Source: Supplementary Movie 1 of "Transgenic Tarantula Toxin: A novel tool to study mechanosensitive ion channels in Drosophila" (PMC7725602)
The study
The authors made transgenic flies carrying a gene for GsMTx4, a tarantula venom peptide that acts on mechanosensitive ion channels, and test its effect in larval sensory neurons using a behavioural assay with a painful mechanical stimulus.

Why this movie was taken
It shows the assay in the control. The label in the frames reads "Control (OrR)": OrR is the wild-type strain, with no toxin transgene. In the assay, wandering third-instar larvae are placed in a petri dish with shallow water, left at least 2 min, and touched once from above, at 90°, on the dorsal abdomen (around segments 5–7) with a nylon von Frey filament giving about 50 mN. The larva is the pale body on the dark background. Single view, no fluorescent marker, filmed with an iPhone through the eyepiece of a dissection microscope and edited in iMovie. The frame interval, playback speed and scale are not given; the caption has no further detail.

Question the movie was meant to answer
How does a wild-type larva behave before, during and after the mechanical stimulus?

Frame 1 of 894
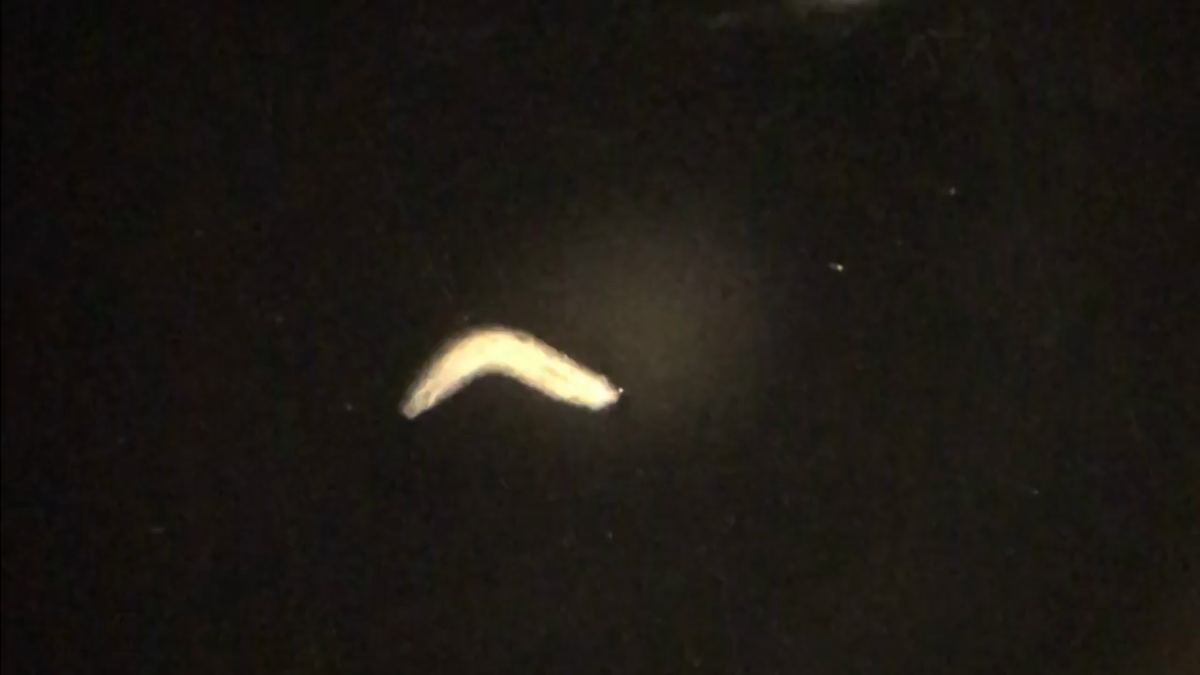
A wild-type larva is resting or exploring in shallow water, its pain circuit intact and apparently not yet challenged, since no filament touches it. Its body is a soft, fluid-filled tube whose segmental muscles pull on the cuticle. In normal crawling, the nerve cord drives waves of contraction from tail to head, and stronger contraction on one side bends the body into a turn.

Beneath the epidermis, class IV dendritic arborization neurons tile the body wall. Other work shows that harsh poking opens mechanosensitive channels in them, including Piezo and the Pickpocket/Balboa DEG/ENaC channels. Their spikes reach the nerve cord, where interneurons such as Basins recruit Goro command-like neurons; the larva bends into a C and rolls sideways around its long axis, then often crawls away fast. The 50 mN touch will probe this pathway. This control carries no GsMTx4, so its channels should respond normally.

Here the larva is bent near mid-body, with both ends pointing to the same side. The narrower end is probably the head and the blunter one the tail. Without contact, the bend is most likely an exploratory turn, but bending also begins the escape response, so a single frame cannot settle which motor programme is running.

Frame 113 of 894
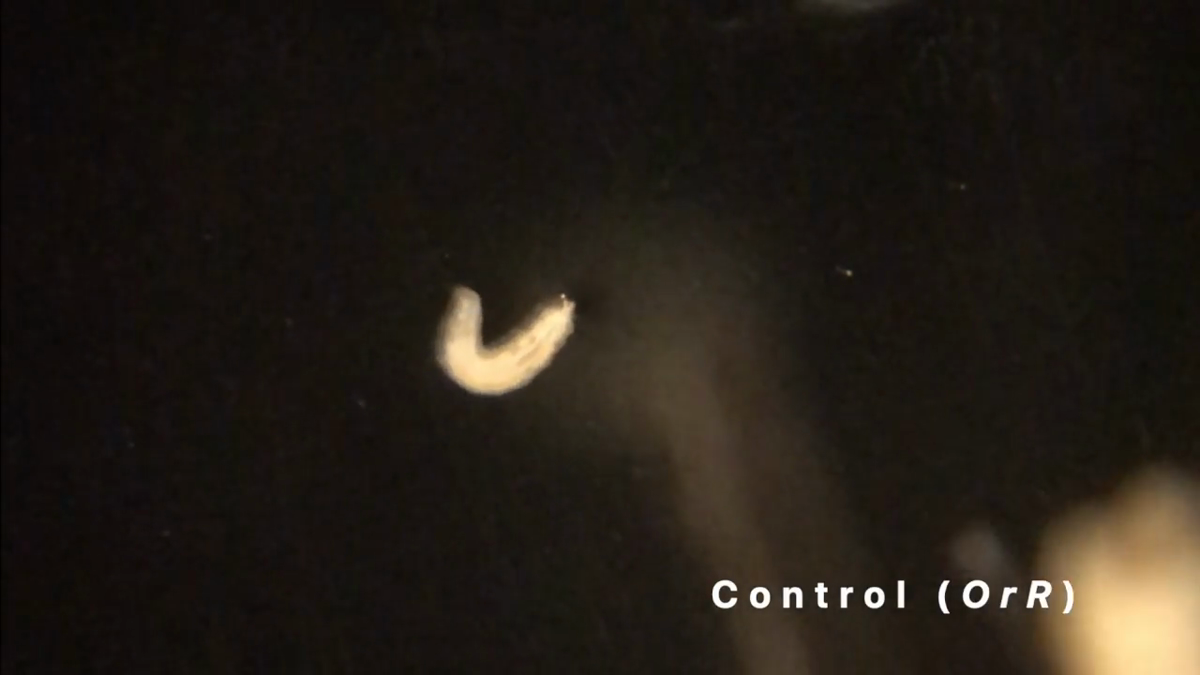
The larva is steering on its own: it straightens its first bend, flicks its head back to the first side, then casts it the opposite way and tightens into a U, all before any visible touch. Muscle contraction probably relaxes on one flank and then strengthens on the other, as in exploratory head casting. The U starts at the head end and deepens farther back while the tail shifts only a little, so thoracic and anterior abdominal segments are probably leading, with little forward crawling in the water.

Midway, the larva also tips partly onto its side in one quick step, stays there briefly and tips back as the U begins. A dark streak along the midline of the posterior abdomen, with a spot on each flank, gives way to a single off-centre spot, and then returns. It can therefore turn part of the way around its long axis without being hurt, perhaps because water gives it little footing.

Bright points at the blunt end fit the posterior spiracles, strengthening the earlier head–tail assignment. The probe now looms out of focus without clear contact, and the U was already forming before it appeared, so class IV nociceptors need not have driven it. Neither a curled posture nor a brief tip onto the side indicates pain in this assay; repeated full rolls after contact would be more telling.

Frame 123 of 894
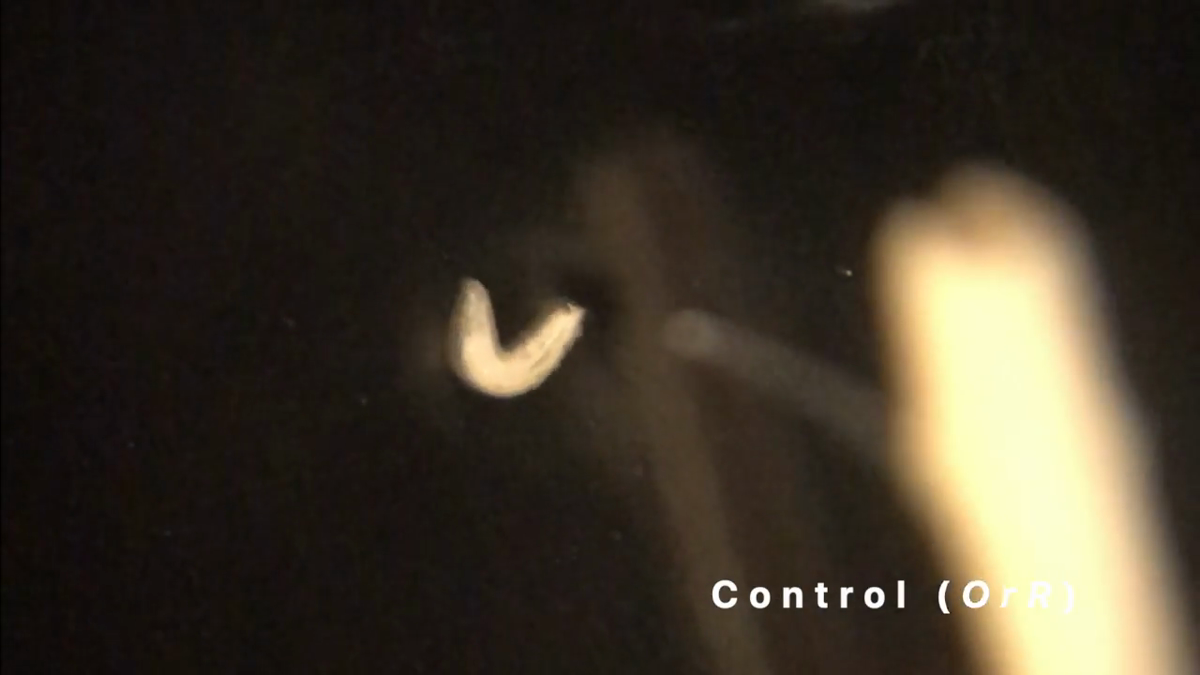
The larva holds its self-generated U while the filament closes in, and it has not yet begun an escape. Its tail-bearing half swings briefly toward the head, narrowing the U, then swings back out to leave a more open V, with only a slight shift of the whole body. The longitudinal muscles on the inner flank are probably still shortened near mid-body, with small changes in tension resetting the posterior segments. Passive rocking in the water could contribute.

The filament tip ends a little under half a body length from the tail, out of focus and with a clear gap. Class IV neurons therefore have no visible mechanical load. The filament's shadow lies near the larva, and larvae do sense light and water vibration, but nothing here ties the tail swing to either cue. No sideways rolling or crawling sprint appears, so this is still pre-stimulus behaviour: the larva will probably meet the touch already bent, and a roll will have to be judged against that posture.

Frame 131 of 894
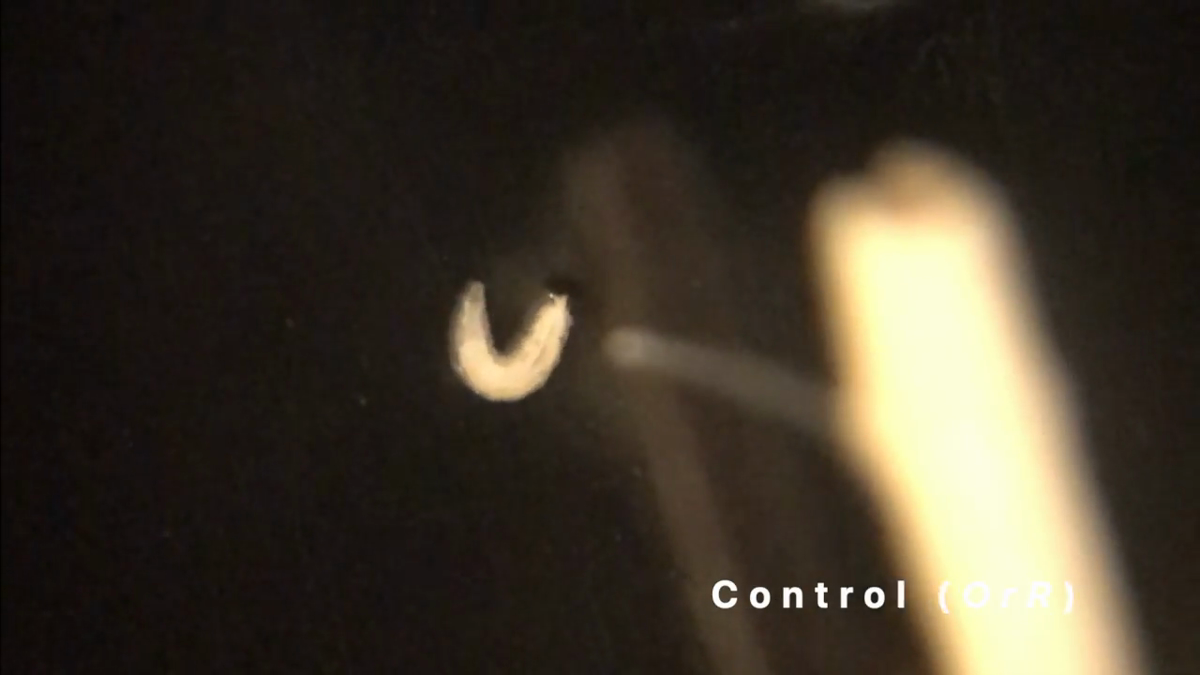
The larva tightens its bend again before being touched, bringing its tail back toward its head and turning the open V into a rounder U. It holds the V at first, then the tail half swings in while the head end barely moves. The curve now spreads into the posterior abdomen, so the longitudinal muscles of those segments have probably shortened along the inner flank. A second inward swing, with a real change of body shape, makes passive rocking less likely and suggests repeated active flexing, as in a larva that is not getting purchase to crawl in water.

The filament has come closer, to about one body width from the posterior flank. The tip is still out of focus and clear of the cuticle, so nothing visible loads the class IV neurons. Water movement or shadow could influence the flexing, but the larva was already doing this earlier, and it shows no roll.

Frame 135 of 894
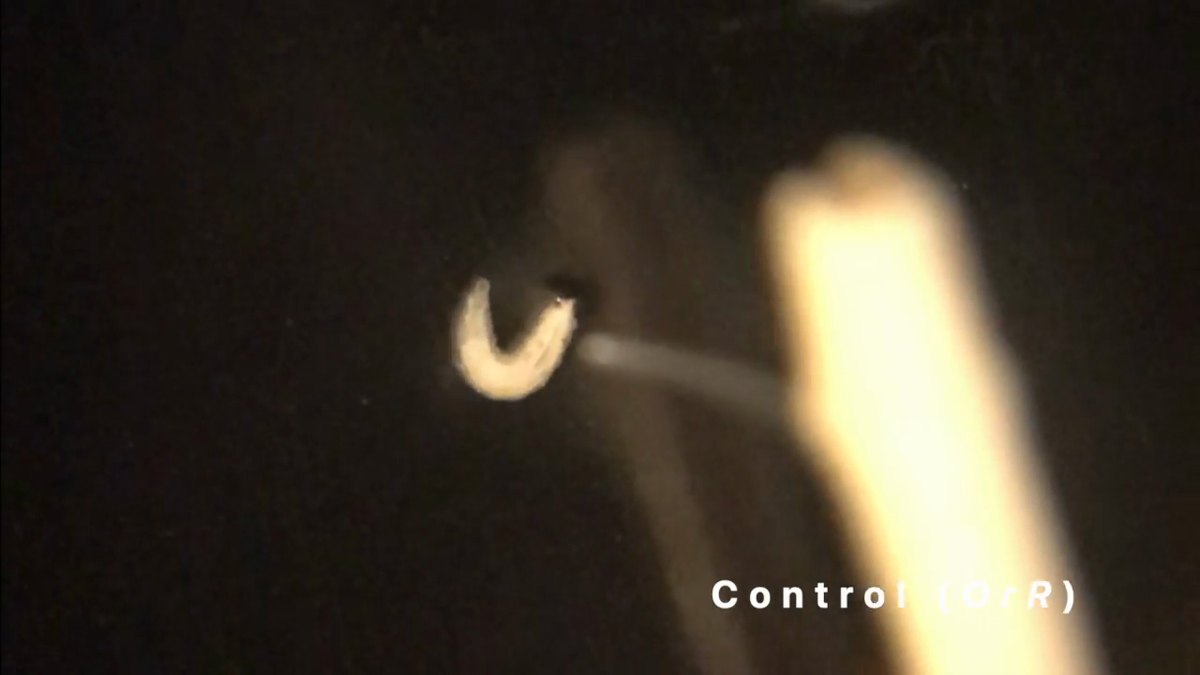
The larva keeps its self-generated U and mounts no escape as the filament reaches the edge of its posterior half. Head, bend and tail all drift together by a small fraction of a body width. The inward tail swing seen earlier has therefore paused, and the flank muscles are probably holding their tension. A shift this small and uniform could be passive drift in the water.

The tip now lies just beside the outer, convex flank near the tail, but it is still blurred and probably above the animal. The cuticle shows no dent and the body does not jerk, so there is no sign that class IV neurons are loaded. Gentle-touch and vibration sensors, such as class III and chordotonal neurons, could detect water movement, yet the larva shows no clear startle or withdrawal.

A dark patch stays beside the spiracles and moves with the tail. It may be a dimple where they meet the water surface, though a shadow is possible.

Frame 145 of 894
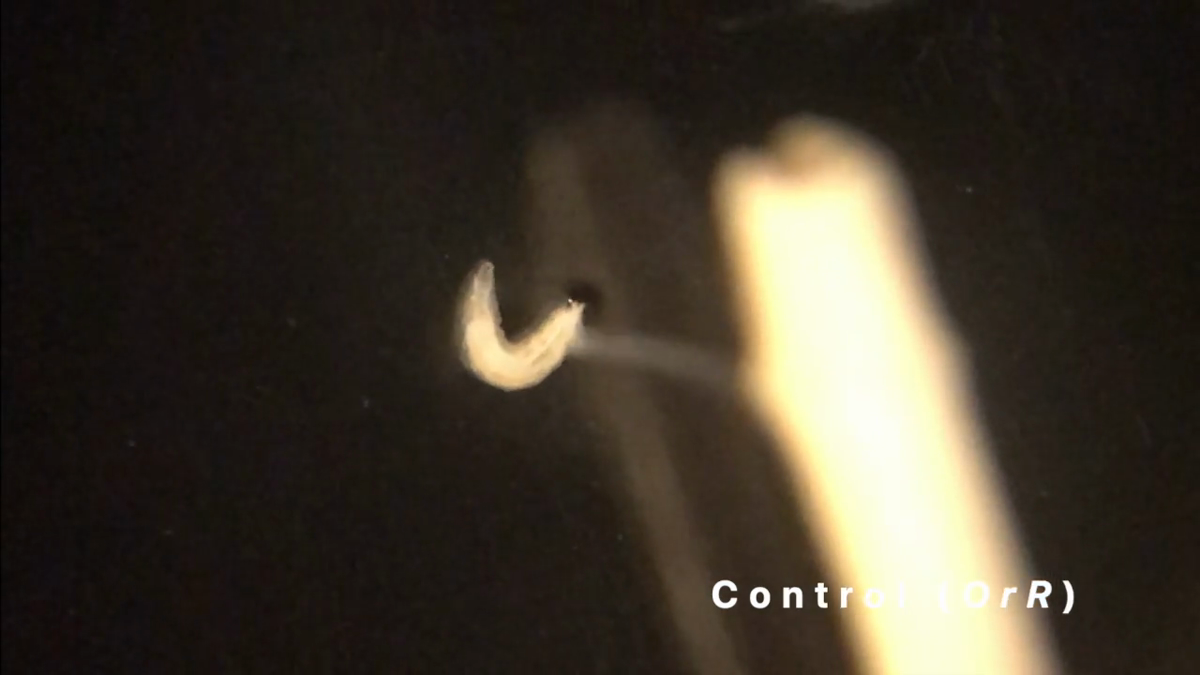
The larva relaxes its U into a more open, J-like curve just as the filament meets its posterior flank in this view, but it still shows no escape. Most of the opening happens in one quick step, after which the pose nearly holds. The tail half swings outward, toward the filament, while the head end reaches a little farther forward. Inner-flank muscles have probably relaxed, perhaps with help from shortening on the outer flank. This resembles the larva's earlier spontaneous opening and is the reverse of the tight C-bend that precedes rolling.

The tip now merges with the edge of the body near the tail, so light contact is possible. Some of that overlap comes from the tail's own swing, and a blurred overhead view cannot show depth. Without a dent or sideways roll, there is no evidence that class IV neurons have been strongly driven; a light brush could engage class III touch neurons instead.

The dark patch still follows the spiracles as the tail swings, favouring a surface dimple around them.

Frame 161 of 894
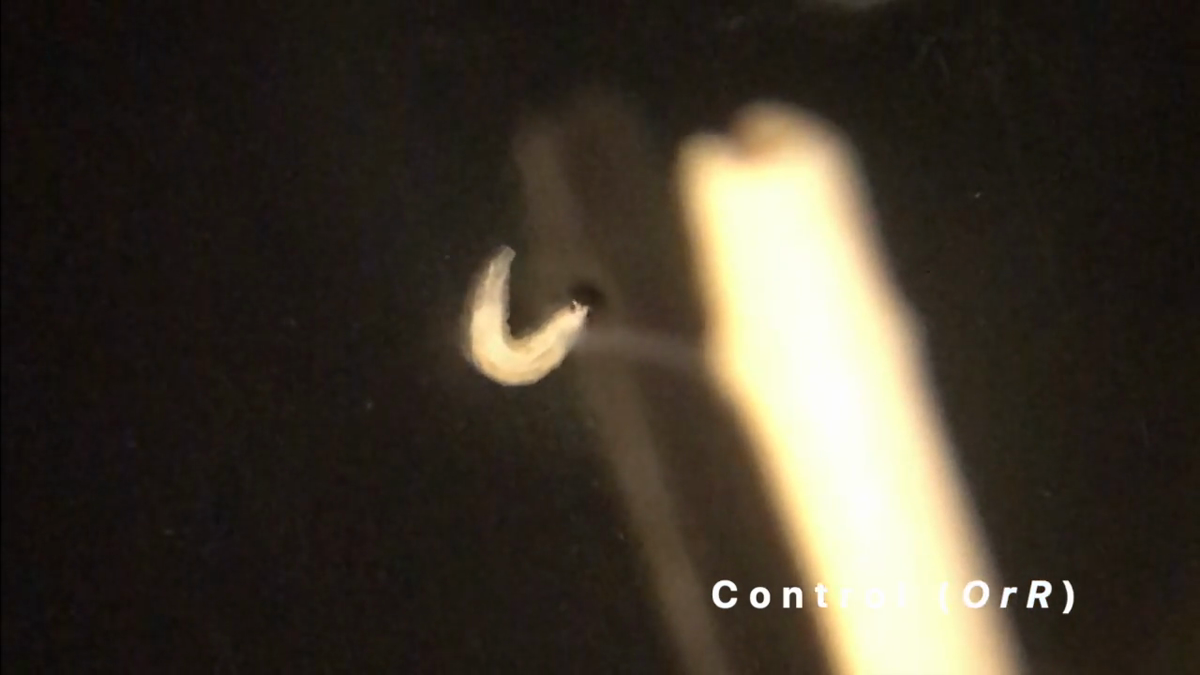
The larva has shifted its steering back to the head end: the thoracic segments curl inward and reach forward while the tail stays nearly in place, turning the J back into a hooked U. The head tip swings toward the tail by roughly half a body width, mostly as a gradual change. Longitudinal muscles on the inner thoracic flank have probably shortened, as in the earlier head casting. The tail half swings outward briefly and returns, so it adds little to the final posture and could be partly rocked by the water.

The filament holder moves closer while the visible filament shortens and its tip stays at the edge of the tail. The filament is therefore either tilting toward vertical or passing over the pale body, where its blur would hide it. Light contact remains possible, but the cuticle shows no dent and the larva does not jerk or roll. Slow head bending without rolling still suggests exploration, not a response driven by class IV neurons.

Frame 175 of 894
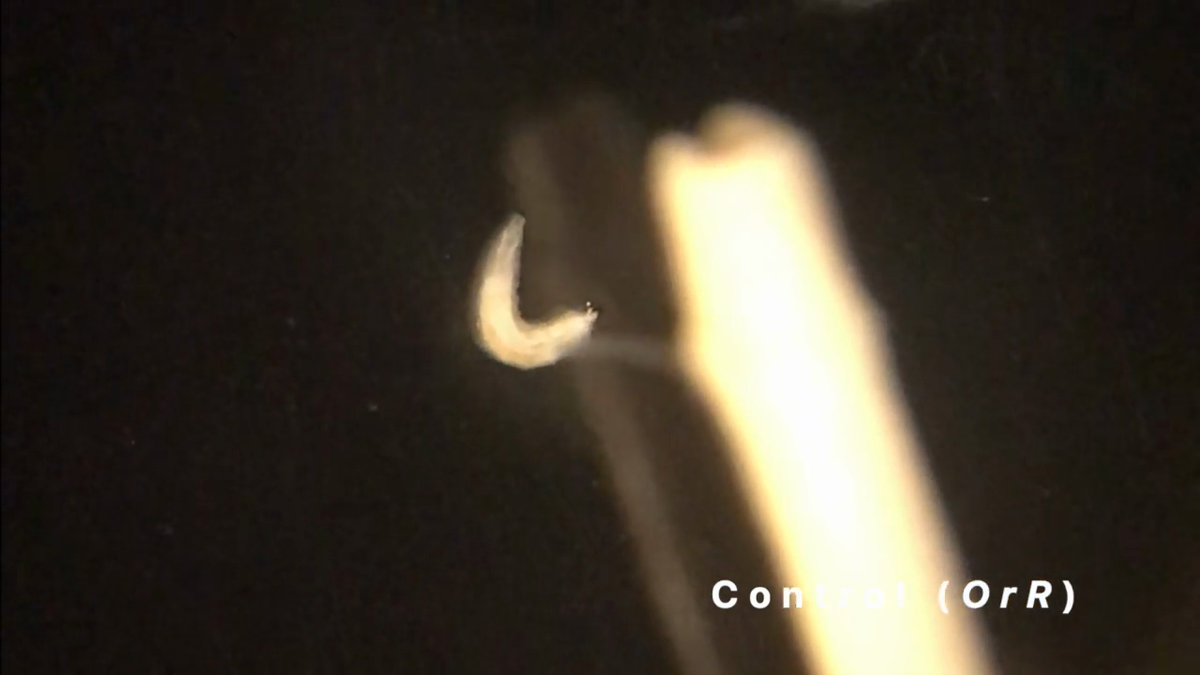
The larva unbends again and stretches its front half forward, still without rolling. The tail half swings outward first; then the head end reaches away from the bend and the U opens toward a J, which it holds. The whole body also shifts slightly in the head's direction. Longitudinal muscles in the anterior segments are probably relaxing on the inner flank, letting internal fluid pressure lengthen the front, as in its earlier exploratory reaching.

The clearest change is at the tail: the dark patch beside the spiracles shrinks and all but vanishes as the head extends, while the spiracles stay visible. If it was a dimple in the water surface, the water-repellent spiracles have probably changed their hold on that surface, perhaps by dipping under or tilting. A light push from the filament, still beside the posterior flank, could do this, but so could the larva's own movement. With no dent, jerk or sideways roll, strong drive to class IV neurons remains unshown.

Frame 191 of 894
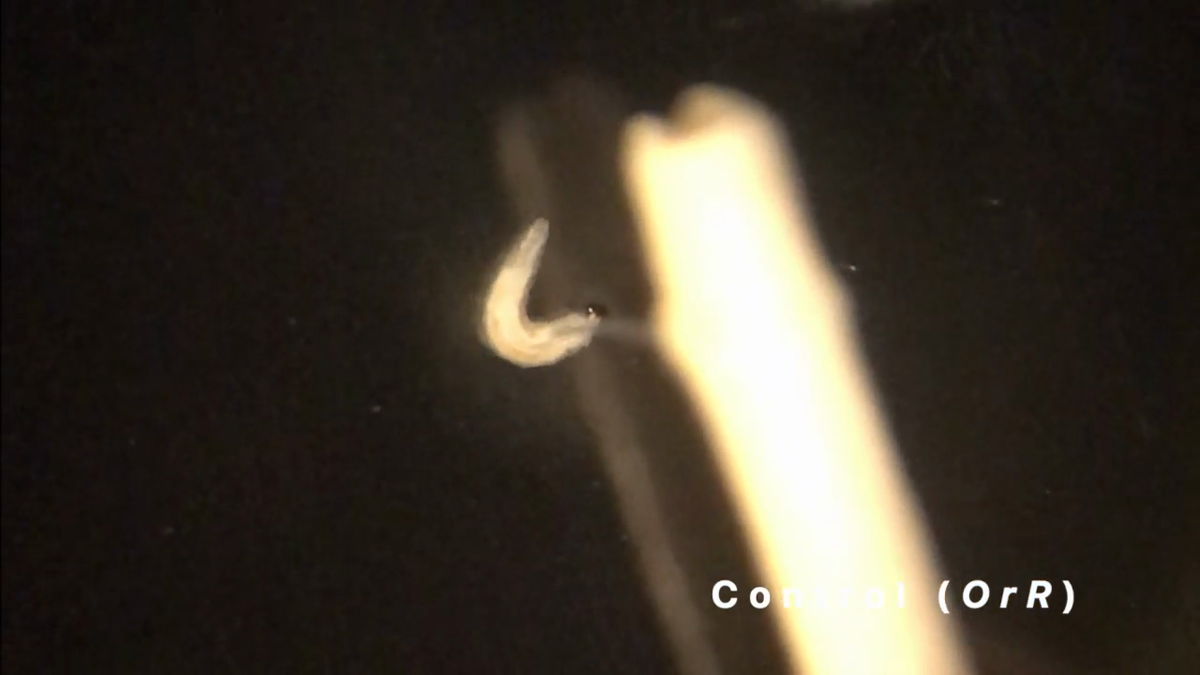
The larva curls its head back toward its tail, reversing its last reach, and still shows no escape. The head end creeps inward at first, then makes most of its move late, covering about half a body width, while the tail tip hardly shifts. As in earlier head casts, longitudinal muscles on the inner flank of the thoracic and anterior abdominal segments have probably shortened again.

The dark patch at the spiracles comes back briefly, fades, then returns larger and rounder with a bright glint as the head curls. This reversibility favours a water-surface dimple or trapped air around the water-repellent spiracles over a shadow. The tail is probably tilting or bobbing at the surface, either through the larva's own movement or a light push.

The filament has slid along to the tail tip and may overlap it, which is behind the intended segments 5–7. Without a dent, jerk or sideways roll, the delivered 50 mN stimulus, and strong class IV drive, remain unshown.

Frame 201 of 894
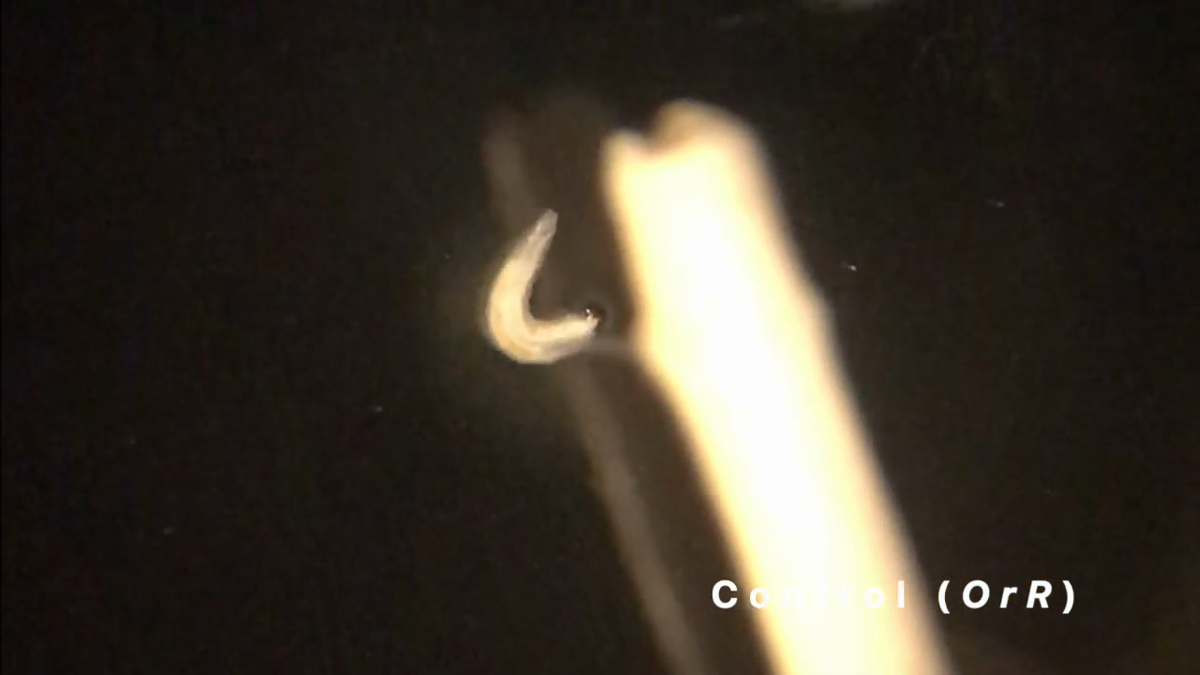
The larva mostly holds its U and adds only a small adjustment, so it is still not escaping. Its head end lengthens slightly away from the bend, by about a quarter of a body width, while the spiracles stay nearly in place. Longitudinal muscles in the anterior segments have probably relaxed a little, letting fluid pressure extend them, although slight drift of the body could contribute.

The dark patch beside the spiracles now has a faint curved rim. That supports a dimple or air pocket held at the water surface, where the water-repellent spiracles can keep access to air.

The filament's visible end has shifted from the tail tip to the outer flank just in front of it. Part of it may pass over or touch the body, but the cuticle shows no dent and the larva no jerk, tighter C-bend or roll. Effective class IV activation therefore remains unshown, and the small head extension resembles its earlier exploratory reaching.

